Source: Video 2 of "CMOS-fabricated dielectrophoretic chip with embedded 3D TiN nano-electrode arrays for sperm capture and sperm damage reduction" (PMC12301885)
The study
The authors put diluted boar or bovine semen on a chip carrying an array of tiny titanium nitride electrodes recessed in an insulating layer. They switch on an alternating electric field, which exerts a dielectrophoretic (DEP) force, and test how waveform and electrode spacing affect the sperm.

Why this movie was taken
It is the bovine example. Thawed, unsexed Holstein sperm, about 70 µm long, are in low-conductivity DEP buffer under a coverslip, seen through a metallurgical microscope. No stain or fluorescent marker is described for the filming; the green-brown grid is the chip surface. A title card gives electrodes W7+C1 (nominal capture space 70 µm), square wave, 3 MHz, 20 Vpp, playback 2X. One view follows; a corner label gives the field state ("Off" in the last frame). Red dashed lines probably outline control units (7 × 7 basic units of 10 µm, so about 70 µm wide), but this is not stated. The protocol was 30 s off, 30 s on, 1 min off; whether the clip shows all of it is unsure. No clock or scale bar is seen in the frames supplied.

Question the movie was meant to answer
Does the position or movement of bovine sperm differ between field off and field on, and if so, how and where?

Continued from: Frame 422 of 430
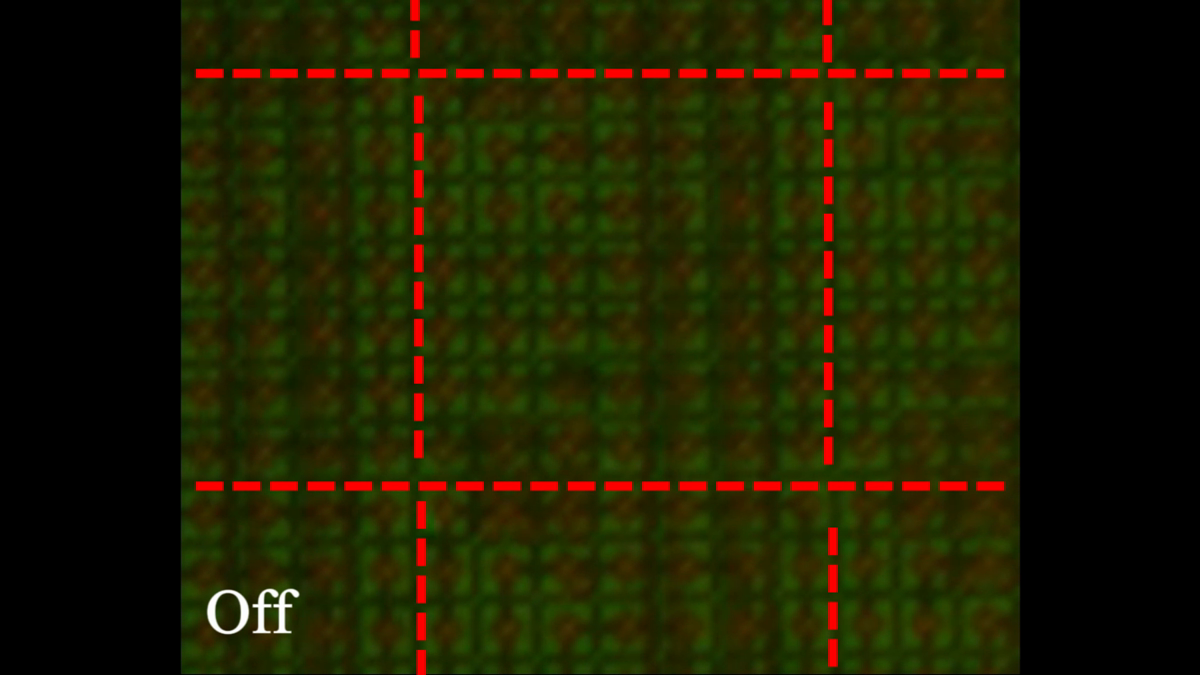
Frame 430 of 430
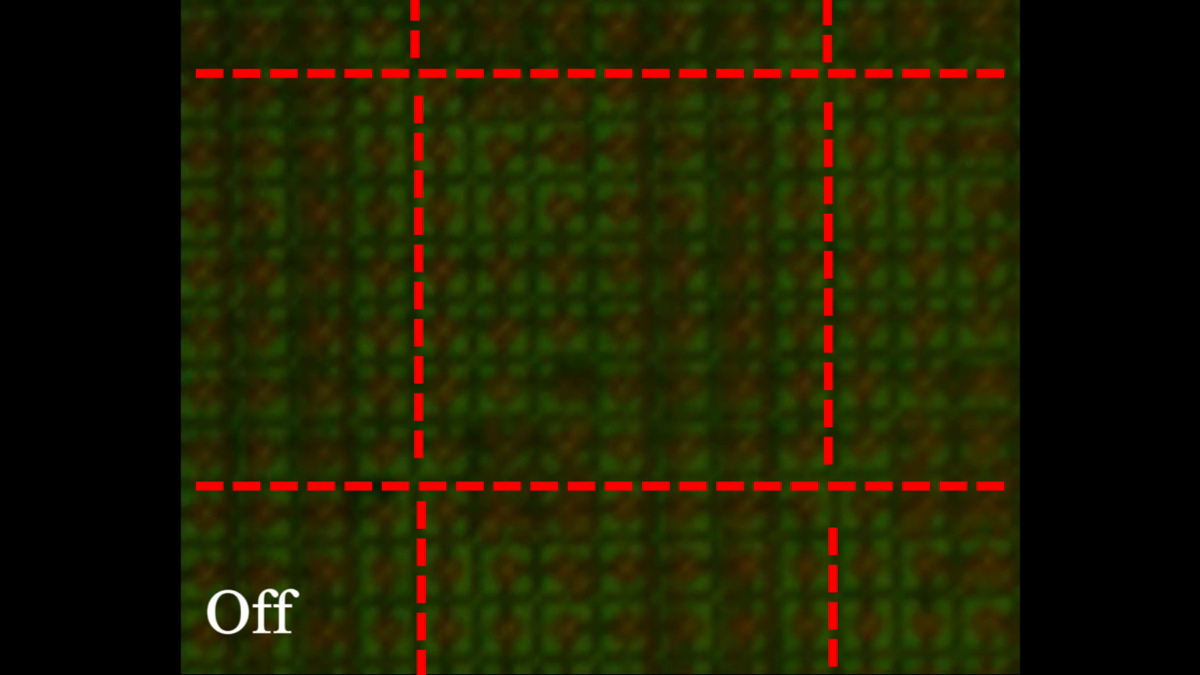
The sperm end the movie in different places, with no lasting sign of the field. The faster cell is now well inside the side neighbouring unit, still on the same line. The marked cell is probably the small dark spot just beyond the lower border, near the unit's far corner, shifting a few microns. The stationary patch remains in the lower half of the central unit.

If the On period is the full 30 s, field-off observation lasts only about 7 s of real time, not the planned minute. On the same assumption the faster cell swims at about 9 µm/s and the two slower ones near 2–3 µm/s with the field on; other clip timings could raise these values somewhat. All are slow beside the average straight-line velocity of about 36 µm/s reported for sex-sorted bull sperm (PMC6199306), as thawing or a buffer poor in ions might cause. The slow cells were the ones most likely to be captured, yet neither was, and no cell disperses from an electrode edge or border because none had gathered there.

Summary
Motile sperm bend their tails with ATP-driven dynein motors, while a non-uniform alternating field polarizes the cell and adds a pull or push. Here three probable swimmers, seen as faint head-sized spots that turn bright or dark, keep their own courses whether the field is off (frames 33–105), on (106–367) or off again (368–430).

The marked sperm is already approaching through neighbouring units before switch-on (44–104). It enters the central unit (157–180), weaves across it, passes the centre (285–297) and probably leaves over the lower border after switch-off (385–430). The authors' arrow follows it in seven jumps totalling about 100 µm. A second cell moves along the upper border in the opposite direction. A third, faster one crosses the lower border with the field on (about 355), the unit diagonally, and the side border with it off (about 406). A dark patch in the lower half of the central unit was there before the field and stays; it is probably a stuck cell or particle.

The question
No clear difference between field off and on is visible. The faster sperm, the best test, swims at about 1.0 µm per frame with the field on and 1.05 off, its heading changing by about 2°. The second cell advances at about 0.2 µm per frame before and 0.3 during. The marked cell covers roughly 0.5 before, 0.3 during and 0.4–0.5 after, so it may slow in the field, but its weave and few sightings make this weak. Opposite headings rule out one shared drift. No cell is lastingly captured at the centre, an electrode edge or a unit border, and none aligns with the array. The marked cell pauses for about 20 frames at a time with the field on, but the second cell did so before it too. A brief or weak hold cannot be excluded, since only three cells pass and the off periods are short.

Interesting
1. The slow cells' heads switch between bright and dark as they weave from side to side (marked cell 157–295; second cell 186–372). A flat head rolling with a three-dimensional beat would do this; about two thirds of free-swimming, sex-sorted bull sperm spin their heads in other work (PMC6199306). Confidence is moderate; changes of focus or the chip pattern beneath could contribute. High-speed imaging of DNA-stained heads would test it.

2. Even slow sperm escape capture. On a related chip, boar sperm were captured better at 3 MHz than at 100 kHz, and it was suggested that a tail lying across several field regions weakens capture (PMC11473421). These cells may also swim too high above the electrodes. Confidence is low. Tracking cell height, and comparing live with immotile sperm at several voltages, would separate these causes.

3. The stationary patch darkens before switch-on and wanders by several micrometres, mostly late in the movie (about 280–430). It may be a tethered or dead sperm, or debris. Confidence is low. Membrane-integrity staining and gentle flow would distinguish them.

